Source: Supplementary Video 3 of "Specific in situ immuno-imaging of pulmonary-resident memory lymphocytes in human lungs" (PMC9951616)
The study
The authors combine fluorescent antibodies with a fibre-based endomicroscope (KronoScan system, Panoptes fibre) that records fluorescence intensity and lifetime, aiming to detect tissue-resident memory lymphocytes in ventilated human lungs ex vivo.

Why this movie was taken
It is a comparison sample for the in vitro tests on lung digest cells. Human peripheral blood mononuclear cells were stained in suspension with FITC anti-CD69 and PE-Dazzle anti-CD103, spun, resuspended in PBS and imaged with the fibre in a black 96-well plate (frame label: TRM_invitro_pbmc_plate). Four panels, left to right: green intensity, green lifetime, red intensity, red lifetime. Green (498-565 nm) is the CD69 channel; red (620-764 nm) is the CD103 channel. Colour bars run 30-80 for intensity and 0-5 for lifetime (unit not printed, probably ns). The system images at about 3 frames per second; a frame counter is printed, but the printed clock time does not advance between the first and last frames. Scale bars 100 µm.

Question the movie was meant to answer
What signal, if any, appears in each intensity and lifetime channel when blood cells are stained with these two antibodies?

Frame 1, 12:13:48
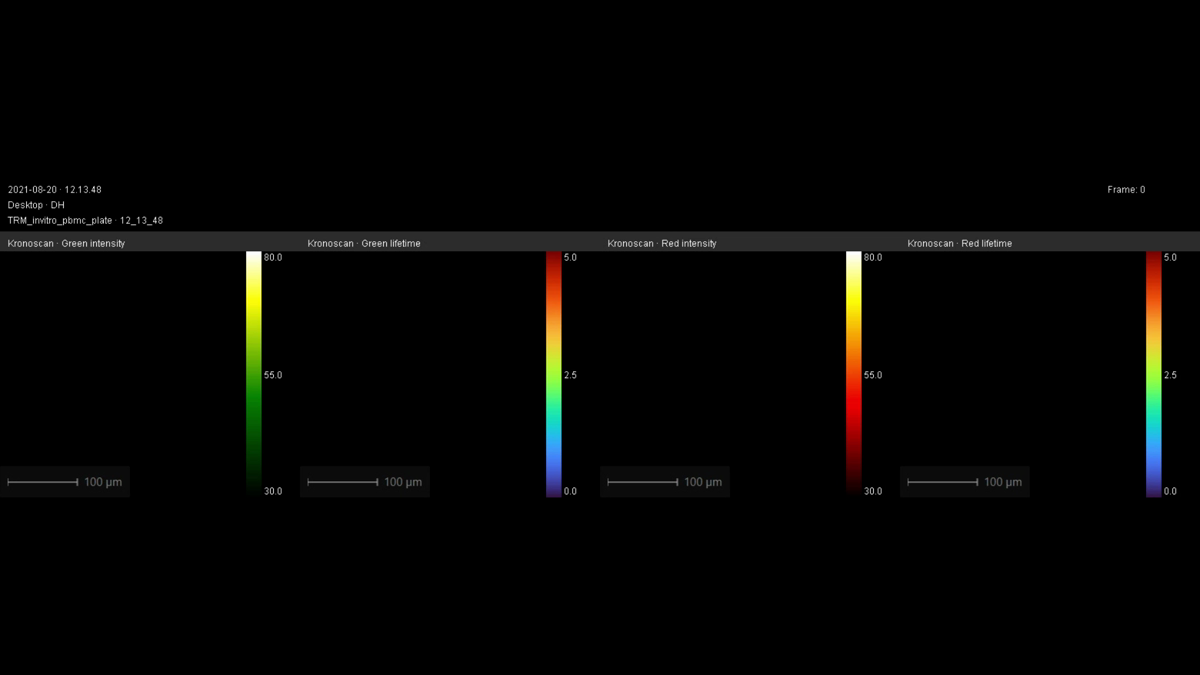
The sample is a suspension of human blood mononuclear cells, mainly T, B and NK lymphocytes plus monocytes, stained for two proteins that help hold memory T cells in tissue. In other work, CD69 binds the S1P receptor S1PR1 and drives its internalisation, so the cell stops following the S1P gradient out of tissue. CD103, the αE integrin chain, pairs with β7 and grips E-cadherin on epithelium. Resting circulating lymphocytes depend on S1PR1 for recirculation and rarely meet epithelium, so most should carry little of either, although recently activated cells can display CD69. Blood therefore tests whether the antibodies mark a residency phenotype or label leukocytes in general. Lifetime adds a second criterion, because it depends on the fluorophore and its surroundings more than on label amount, and may help separate bound dye from autofluorescence.

At this moment no cell registers as positive: the CD69 and CD103 intensity panels show nothing above the display floor of 30, and neither lifetime panel contains a readable value. This fits low expression, but cannot establish it. Unlabelled cells are invisible here, so cells may be absent from the fibre's view, too dim to display, or not yet recorded in this opening frame.

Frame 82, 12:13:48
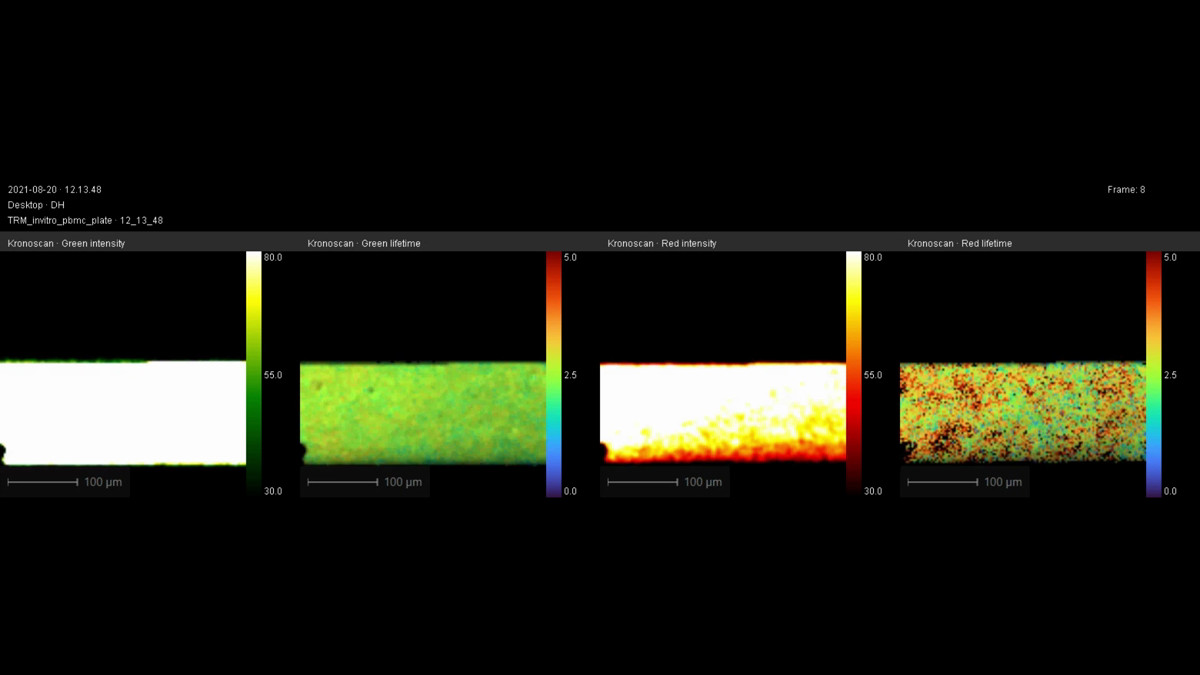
No CD69 or CD103 response by the cells can be read from this burst of signal. A lymphocyte is only about 7-10 µm across, and membrane-bound antibody should give separate cell-sized spots, as the CD69 channel does in the paper's lung digest recording (Supplementary Video 1). Here a strip over 300 µm wide and about 150 µm deep fills both intensity panels, and the CD69 channel is saturated, which could hide individual cells. The strip's straight edges, one stepping partway along a line, suggest a signal switching on and off during the scan, for roughly 0.14 s, not cells settling or arriving.

The CD69-channel lifetime is fairly even, around 2.3-2.7 on its scale, so one diffuse source probably dominates: stray light, unbound FITC antibody, or fibre or well autofluorescence. The CD103-channel signal fades along the strip and its lifetime is scattered, about 2.3-3.9, suggesting weaker or mixed emission, possibly including spill-over from FITC, so it is not evidence for CD103.

The counter ran from frame 0 to frame 7, about 2.7 s, with every panel blank, so recording was under way. Those frames could mean dim or absent cells, or excitation that was not yet reaching them.

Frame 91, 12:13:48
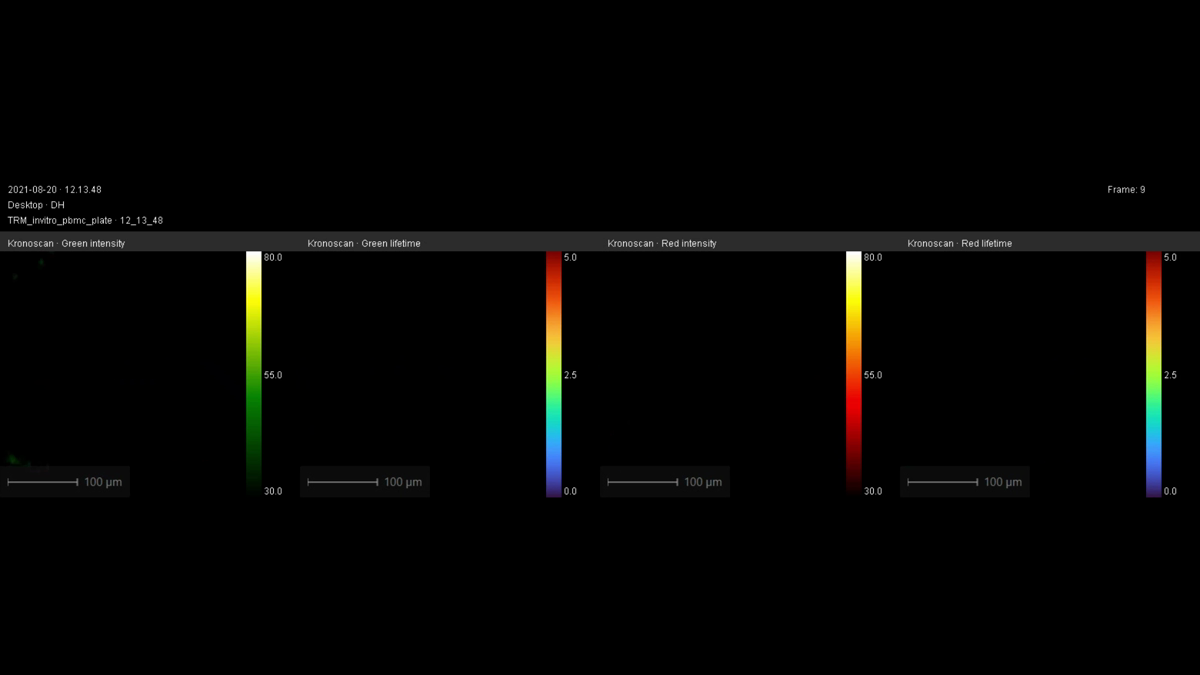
The cells cannot have caused the burst's disappearance. Both intensity channels fall from saturation to almost nothing by the next frame, about a third of a second later, and the strip's straight lower edge shows that the burst had already ended within the previous scan. That is far too fast for leukocytes to shed antibody or clear a field hundreds of micrometres wide by drifting. Unbound FITC or steady autofluorescence would persist under constant illumination, so of the sources considered earlier, a brief change in excitation or stray light is now likelier, and the burst's lifetime should not be read as FITC's.

What remains is a few faint spots in the CD69 channel, barely above the floor and roughly cell-sized, with no CD103 counterpart or readable lifetime. They lie on the rim of the fibre face, at corners that also light up in the paper's other blood-cell recording (Supplementary Video 4), so light collected at the rim is likelier than CD69-positive lymphocytes or autofluorescent monocytes. If the system is detecting normally, a nearly blank field could be the sample's true baseline, consistent with little CD69 or CD103 on blood cells, though their presence in view is still unproven.

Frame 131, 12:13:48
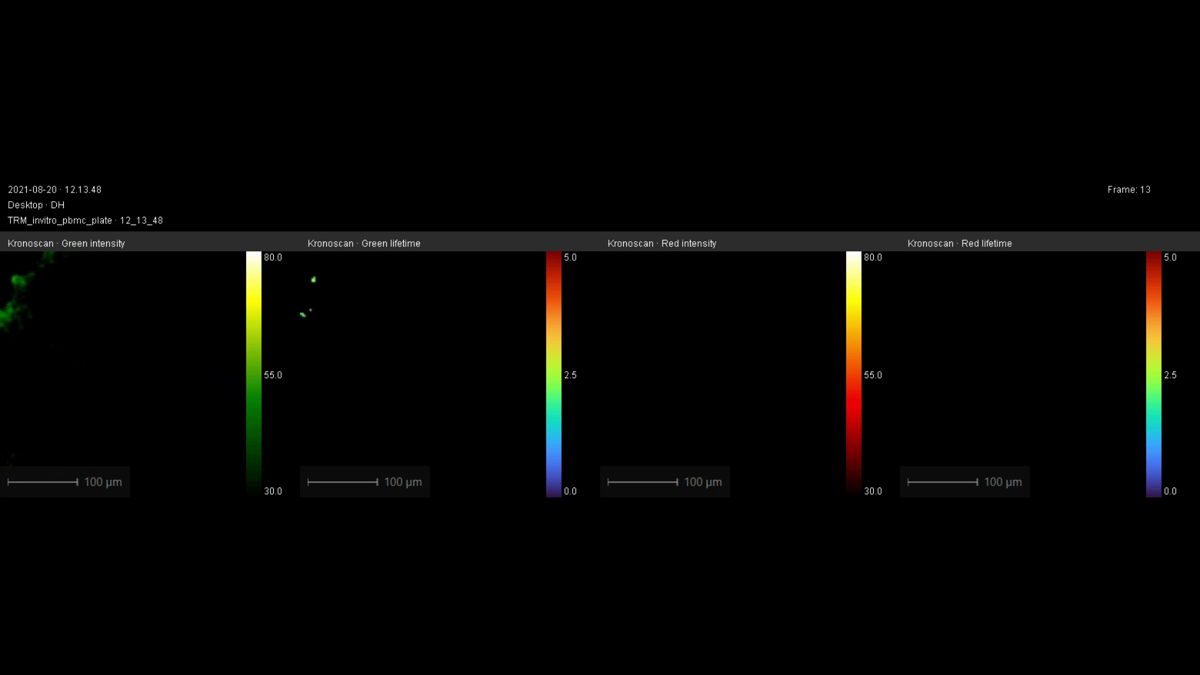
The blood cells still give no resolved CD69 signal; what is detected now follows the face of the fibre. Faint spots roughly 10 µm wide give way in frame 12 to a patchy mesh about 170 µm long against one edge, which is gone one frame later, while a bead and a chain trace the corner of the rim. The paper's other blood-cell recording (Supplementary Video 4), a different staining, shows the same bead and chain and a similar mesh texture at the same positions. The mesh is therefore probably diffuse light gathered through unevenly transmitting fibre cores, perhaps from stained fluid or the fibre itself, and not a sheet of clumped cells. Because the scan builds each frame line by line, a glow that changes during the scan could brighten the corner and mesh at different moments. A third of a second is also far too short for CD69 to reach the membrane. A patch about 30 µm across on the edge below the corner, brightest in frame 13, could still be a few cells or debris.

A few of the brightest points yield lifetimes of about 2-2.5. Cell-sized CD69-channel spots in the lung digest recording (Supplementary Video 1) mostly read 1.5-2.1, and this movie's burst read 2.3-2.7, so these few points separate nothing. CD103 stays below the display floor, so there is no dual-positive residency phenotype. A baseline without detectable CD69-positive cells therefore remains possible.

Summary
Tissue-resident memory lymphocytes are retained partly by CD69, which removes the exit receptor S1PR1 from the cell surface, and by CD103, which with β7 grips epithelial E-cadherin. Most circulating lymphocytes should carry little of either, so blood tests whether the two antibodies report residency or label leukocytes generally. The printed clock stays at 12:13:48, so times here come from the printed frame counter, 0 to 30, at about 3 frames per second.

No cell registers in frames 0 to 7, although recording was running. In frame 8 (about 2.7 s) a broad strip fills both intensity channels and is gone by frame 9. Similar bursts return in frame 20 (about 6.7 s), over nearly the whole fibre face, and across the end of frame 25 and start of frame 26 (about 8.5 s). They are too fast and too uniform for cells, and the lung digest recording (Supplementary Video 1) shows a similar band, so they probably reflect a brief change in excitation or stray light. In frames 9 to 13 weak CD69-channel signal follows the fibre rim, with a mesh in frame 12. In frames 23 to 25 a CD69-channel glow spreads over most of the face. A separate patch, about 105 by 80 µm, keeps its place relative to the fibre from frame 17 to frame 30, though it is often faint, and it dims over the last second. It is probably material stuck to the fibre.

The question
The movie answers this partly. Outside the bursts, the CD69 channel shows rim light, the transient glow and the patch, but no scattered cell-sized spots that can be told from background. The glow reads about 2.4-2.8 in lifetime, and the few readable points of the rim and patch about 1.9-2.5. The CD103 channel shows neither intensity above the display floor nor a readable lifetime, so no dual-positive cell is detected. The bursts give strong signal in both channels, with an even CD69-channel lifetime near 2.2-2.7 and a scattered CD103-channel lifetime, but they should not count as staining. By contrast, the lung digest, recorded about 80 s later on the same display scales, shows more than 20 cell-sized CD69-channel spots per frame, some with CD103 signal. Blood cells are expected to be largely negative (lower CD69 and CD103 than on pleural-effusion lymphocytes in PMC8084674), and the movie fits that. It cannot prove it: unlabelled cells are invisible, and no marker shows that cells lay in view.

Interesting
First, the frame 12 mesh and the rim chain recur at the same positions in the second blood recording (Supplementary Video 4), so they probably belong to the fibre and its light collection, not to clumped cells. Confidence is moderate to high. Imaging PBS alone, then unstained cells, with the same fibre would test it.

Second, the persistent patch is absent from those positions in both Supplementary Videos 1 and 4, so it is not part of the fibre's fixed pattern. It could be clumped cells or debris on the tip; platelets carry CD69 (PMC10201016), so platelet-leukocyte clumps could contribute, as could Fc-receptor binding by monocytes. Confidence is low. A CD41 co-stain, Fc block, isotype controls and a nuclear dye would test it.

Third, cell-sized CD69-channel spots in the lung digest mostly read shorter, 1.5-2.1, than the diffuse glow here, 2.4-2.8. Lifetime may therefore help separate labelled cells from background, but autofluorescence could also contribute and added stray light could shift the reading. Confidence is low. Labelled beads, unstained cells, and flow cytometry of the same tubes with CD103-positive lung T cells as positive control would test it.

